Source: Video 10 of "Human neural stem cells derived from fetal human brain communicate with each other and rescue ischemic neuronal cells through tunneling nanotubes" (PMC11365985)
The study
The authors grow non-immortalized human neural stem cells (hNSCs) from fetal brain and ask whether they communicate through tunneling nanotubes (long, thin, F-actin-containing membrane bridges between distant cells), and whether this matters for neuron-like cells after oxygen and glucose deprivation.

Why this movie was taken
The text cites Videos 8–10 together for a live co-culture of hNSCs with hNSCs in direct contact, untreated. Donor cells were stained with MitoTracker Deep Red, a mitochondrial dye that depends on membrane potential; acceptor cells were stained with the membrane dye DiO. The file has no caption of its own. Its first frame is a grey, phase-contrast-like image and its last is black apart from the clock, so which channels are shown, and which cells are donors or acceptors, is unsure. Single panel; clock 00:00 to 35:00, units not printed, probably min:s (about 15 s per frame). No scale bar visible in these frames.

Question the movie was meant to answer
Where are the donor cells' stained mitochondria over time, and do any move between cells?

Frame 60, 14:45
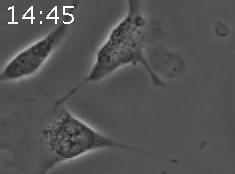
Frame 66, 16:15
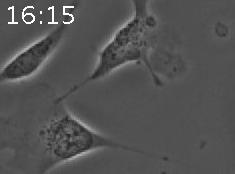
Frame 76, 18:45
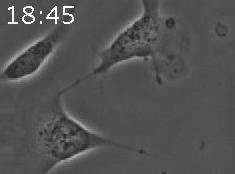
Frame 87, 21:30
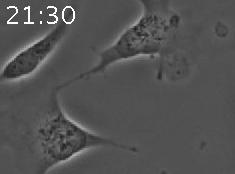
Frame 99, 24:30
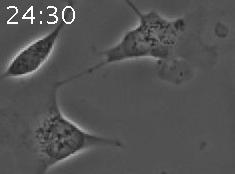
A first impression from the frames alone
Tether cargo stays nearly stalled, then advances, starting minutes after the junction engages. The phase-visible bead hardly moves from about 14:45 to 20:00, lying near the middle of the tether by eye. It then moves toward the central cell and lies closer to the cone by 24:30. Uniform stretching of the tether would keep its fractional position roughly constant, so this looks more like transport or flow. According to the earlier notes on the paired Video 8, MitoTracker packets move with it and change their distance from the junction. The delay after the junction engages (about 17:30) could mean that tension or a changed junction releases cargo, but with one event this is only a guess.

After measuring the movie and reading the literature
Bead on a cell tether pauses, then creeps
In one thin bridge between two human neural stem cells, a small lump held its place for about three minutes and then crept toward one cell for about seven minutes, but how much of that was sliding and how much was being pulled along depends on the landmark used to measure it.

What could not be tested comes first: there is one bead on one tether, no perturbation, and no second tether measured the same way. Nothing here tests cause.

The central, DiO-labelled cell backs away from a MitoTracker-bright neighbour and leaves a thin tether carrying a phase-dark bead, visible as one continuous line in a kymograph that follows the tether.

Two things survive every landmark I tried. The bead holds its place from about 14:45 to 18:00, and it then makes a net advance toward the central cell until about 25:45. Movement starts at frame 71-76 by junction and cone and at frame 71-73 by all six ways of locating the soma. The first reader's stall is therefore real but ends near 18:00, about two minutes earlier than stated.

The shape of the advance does not survive. Measured against the cone tip, the bead steps forward by 20:30 and afterwards rides with the stretching tether. Measured against the soma, it keeps a constant distance until 21:45, as if towed while the junction side pays out, and only then gains 7-10 pixels on the cell. The cone changes shape in this interval, so I do not choose between these. Uniform stretching of the whole span fits neither, so the reader's objection to uniform stretch stands; 'transport' beyond towing is likely but unproved.

The idea that engagement of the junction releases cargo after minutes is not supported. Onset and kink coincide within about a minute, the bead had already shifted before the kink, and withdrawal of the cell would produce both.

Video 8, after correcting an overlay shift measured on a separate bulb, shows MitoTracker packets moving unequally in this tether. One lies within 2.7 pixels of the bead from frame 92 to 110 but 3-5 pixels behind it at frames 86-90, so their identity is uncertain. Red material was in the acceptor's process from the first frame; these frames need not show a crossing between cells, which is inference.

Speed is about 20 nm/s relative to the junction, if the clock is min:s. Stop-and-go mitochondria at 28 nm/s in lymphoma nanotubes are published (PMC11011538), as is bulk movement with lengthening neurites (PMC5544698). Fig 5A shows the packet on this tether and the text calls the passage swift; no speed or pause was found. Fig 4 and Supplementary Figs 1-3 add none. Videos 5 and 12 show shifting beads or packets by eye only.

This is an ordinary case. Its use is as a warning: on a moving tether, conclusions about transport can reverse with the choice of landmark.

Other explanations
1. Uniform stretch throughout: about 5%. Against: fraction rises with cone and with all 6 soma landmarks. For: fits f83-104 by cone.
2. Mechanical towing only, with the junction side paying out and the cone or soma side reeling in: about 25%. For: bead-soma distance flat at f72-88; the cone-side length falls from 22.8 px at f71 to 12.1 px at f86. Against: packets in the one tether move unequally. Not excluded for the bead alone.
3. Tension or a changed junction releases the cargo: about 5%. For: kink near f70-72, onset f71-76. Against: no measurable delay of minutes, the bead moved at f59-62 before any kink, and soma-based onset (f71-73) coincides with the kink, as simple geometry or towing would also give. One event.
4. Artefact of tracking or landmarks: under 5% for stall plus net advance; likely for the exact shape of the advance. No time lag was found between movies.

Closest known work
Nearest, opened: PMC11011538. Mitochondria in B-lymphoma nanotubes move in a saltatory way with frequent stops at 28 +/- 11 nm/s, with motor inhibitors. Same: pausing and speed. New here: only another cell type, one bead, and the dependence on landmark.
PMC5544698, opened: phase-dense material and docked mitochondria move in bulk with neurite elongation, 1-100 um/h. Same: cargo carried with a lengthening process (about 70 um/h here). Differs: growing axons.
PMC10598779, opened: mitochondria moving in glioblastoma nanotubes; no pause analysis in passages read.
Abstracts only: PMC4476149 (lipid droplets as nanotube cargo), PMC6334941 (particles in membrane tubes), PMC7018976 (tube beading).
PMC11365985: the source.

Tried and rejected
- My first-draft claim that f74-81 holds the only movement stretching cannot explain, and that f81-104 is passive: dropped, because all 6 soma definitions show no plateau and put the gain on the soma at f88-104.
- Bead lying between two packets: came from a wrong overlay offset.
- Firm identity of bead and packet: dropped, 3-5 px mismatch at f86-90.
- 'Near pause' at f83-88: in image x only; from the junction it still moves 24.6 to 27.1 px.
- Time lag between the movies: zero.
- Green DiO bead track and green cone edge after f84: unusable.
- Video 6: red only, no comparable bead.

